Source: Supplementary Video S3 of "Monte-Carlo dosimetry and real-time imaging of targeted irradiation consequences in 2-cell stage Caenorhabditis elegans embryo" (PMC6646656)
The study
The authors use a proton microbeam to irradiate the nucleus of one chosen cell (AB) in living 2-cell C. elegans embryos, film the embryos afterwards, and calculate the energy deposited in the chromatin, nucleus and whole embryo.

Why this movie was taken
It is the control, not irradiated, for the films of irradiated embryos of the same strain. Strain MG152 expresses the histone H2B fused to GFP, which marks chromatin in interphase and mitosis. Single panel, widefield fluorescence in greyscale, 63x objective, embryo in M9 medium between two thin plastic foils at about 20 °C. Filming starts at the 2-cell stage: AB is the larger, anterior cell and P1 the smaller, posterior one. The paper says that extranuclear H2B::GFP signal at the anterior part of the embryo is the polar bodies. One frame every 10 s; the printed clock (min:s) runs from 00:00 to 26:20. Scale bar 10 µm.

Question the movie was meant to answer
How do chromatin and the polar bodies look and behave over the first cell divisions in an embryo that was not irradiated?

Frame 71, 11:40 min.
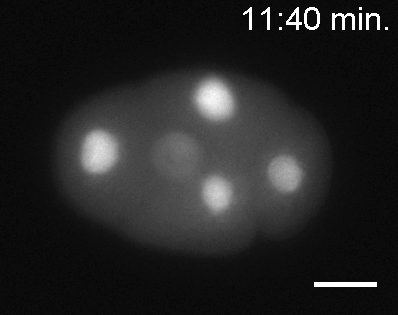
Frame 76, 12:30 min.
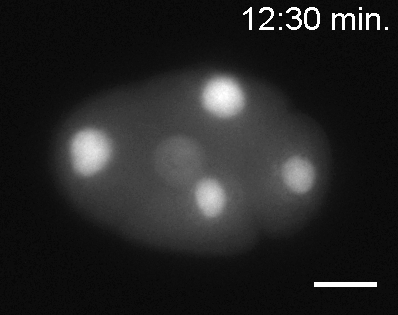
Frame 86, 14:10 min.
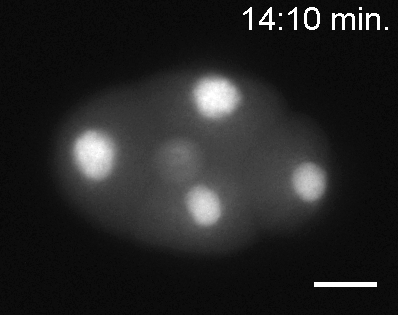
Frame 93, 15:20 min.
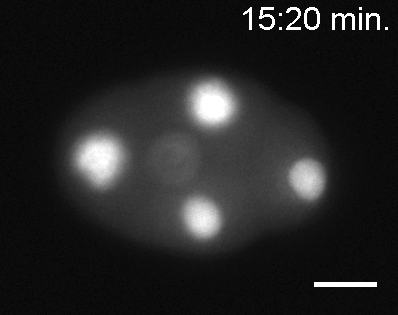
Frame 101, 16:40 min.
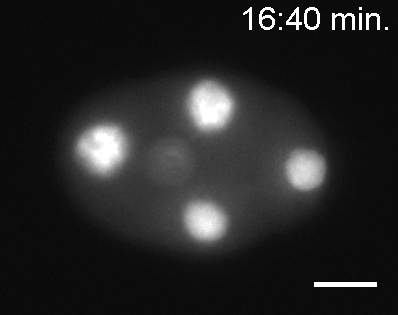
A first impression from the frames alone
The polar-body signal migrates from the AB furrow region to EMS and changes depth relative to the nuclei. Seen: the defocused glow drifts away from the ABa-ABp interface toward EMS, shrinks from about 8 µm (11:40) to about 6 µm (19:10), and becomes a sharp object about 2.5 µm wide by 24:40-26:20, inside EMS's apparent outline. One shrinkage step near 18:40 coincides with a focus change. Later sharpening continues over minutes while EMS's chromatin stays recognisable, so some real movement in depth is likely. Other work reports AB blastomeres as the usual engulfers of the second polar body. A position in EMS would be a different fate, or the body could sit in the gap where three cells meet.

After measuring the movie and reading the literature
Discarded egg chromosomes may end up near EMS
In one undisturbed worm embryo, the polar body (a tiny discarded packet of egg chromosomes) is pulled in by the AB cleavage furrow, but later appears on the EMS side of the visible border between EMS and the AB descendants, where the authors would place it inside an AB daughter; whether it is really inside EMS was not tested.

The test this claim most needs, a membrane marker with a z-stack, cannot be run on this movie. What follows is one embryo (1 of 1 unirradiated, same marker).

In C. elegans the second polar body sits on AB, is swept inward when AB divides, and is then eaten by a blastomere. The first part is plain here: a bright dot leaves the anterior surface, enters with the AB furrow between 05:30 and 07:00, and becomes a faint disc between ABa and ABp.

The later drift is real. The disc approaches EMS chromatin from 9.6 µm (frame 114) to 6.3 µm (129), then keeps 6.2-7.0 µm as EMS shifts. Its shrinkage is optical: the late object stays 2.5-2.9 µm wide while its edge sharpens. Movement in depth is undecided. At 18:40 the whole image refocuses, and afterwards P2 blurs while EMS and the body sharpen, as slow refocus or embryo tilt would do. Outline sharpness missed the 18:40 step, so it is no control.

Position is the interesting part. At 23:10-24:40 a dark arc, the border between EMS and the AB descendants, passes above the body, by eye 4-5 µm away, with body and EMS chromosomes sharp together. That favours EMS over the three-cell cleft or an AB daughter.

Some measurements go against this. The automatic border finder gives 3.7-3.9 µm at frames 147-150, but similar gaps where no arc is visible, so it adds little; a second version failed. Background beside the body matches AB, not EMS, cytoplasm, although nearby halos contaminate it. After frame 150 the arc fades. I put the EMS location at about even odds; being in a phagosome, and any mechanism, are untested.

Other movies do not confirm it. In irradiated S4 the body enters by the furrow but stays near the ABa-ABp bridge until 20:00, when the movie ends. S5 has a dark gap or inclusion at the three-cell corner, supporting the extracellular rival.

The paper reports furrow entry and an AB-daughter fate; Fig. 5a stops at 20:00. Fig. 2a and the supplementary images were not viewed. The nearest paper says AB blastomeres 'normally' engulf the body; another says an anterior cell. What remains new is a possible exception in one embryo, and an unread 2018 study may already list it.

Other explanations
1) Inside a lobe of ABa or ABp overlapping EMS in depth (about 28%). For: the usual published fate, the source paper's statement, AB-like background beside the body, S4's dot staying by ABp. Against: sharp in the same plane as EMS chromatin, below the border arc. 2) Extracellular, where ABa, ABp and EMS meet (about 17%). For: S5 has a persistent dark spot or gap there. Against: by eye the body is 4-5 µm from the arc; uptake is normally complete 5±2 min after the 4-cell stage (PMC11581207). 3) On the outer face over EMS (about 5%): depth alone does not exclude it, but it was seen entering the furrow. 4) Migration that is only cell rearrangement plus refocusing: partly true whichever cell holds it. The border moves up over the body as ABa/ABp divide (frames 130-148) and the size change is optical. It does not explain the late place relative to the arc.

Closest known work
Nearest: PMC11581207 (opened, passages). Second polar body engulfed by blastomeres 5±2 min after the 4-cell stage begins (n = 11); 'AB blastomeres normally engulf the second polar body'. Same body, stage and process; differs in the engulfing cell and in having membrane markers. PMC6677802 (opened, passages): the second polar body 'is phagocytosed by an anterior cell'. PMC5087666 (opened, passages): midbodies of early embryos are released and phagocytosed; different cargo. What is left as new: a possible EMS instead of AB fate in one embryo. I found no EMS count in the passages read, but 'normally' allows exceptions, and the original 2018 study (their ref. 2) was not found by search and not read; it may already list EMS.

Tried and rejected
Gaussian tracking: failed near nuclei and at frames 118-122; replaced by a masked disc fit. Outline sharpness as focus control: missed the known step, rejected. Automatic border finder: gives similar gaps where no arc is visible, so weak; high-pass version spoiled by halos. Cytoplasm brightness as a test of the host cell: AB-like beside the body, against EMS but halo-contaminated; brightening at EMS envelope breakdown occurs on both sides. S5 dark spot as the polar body: cannot be told from a gap.

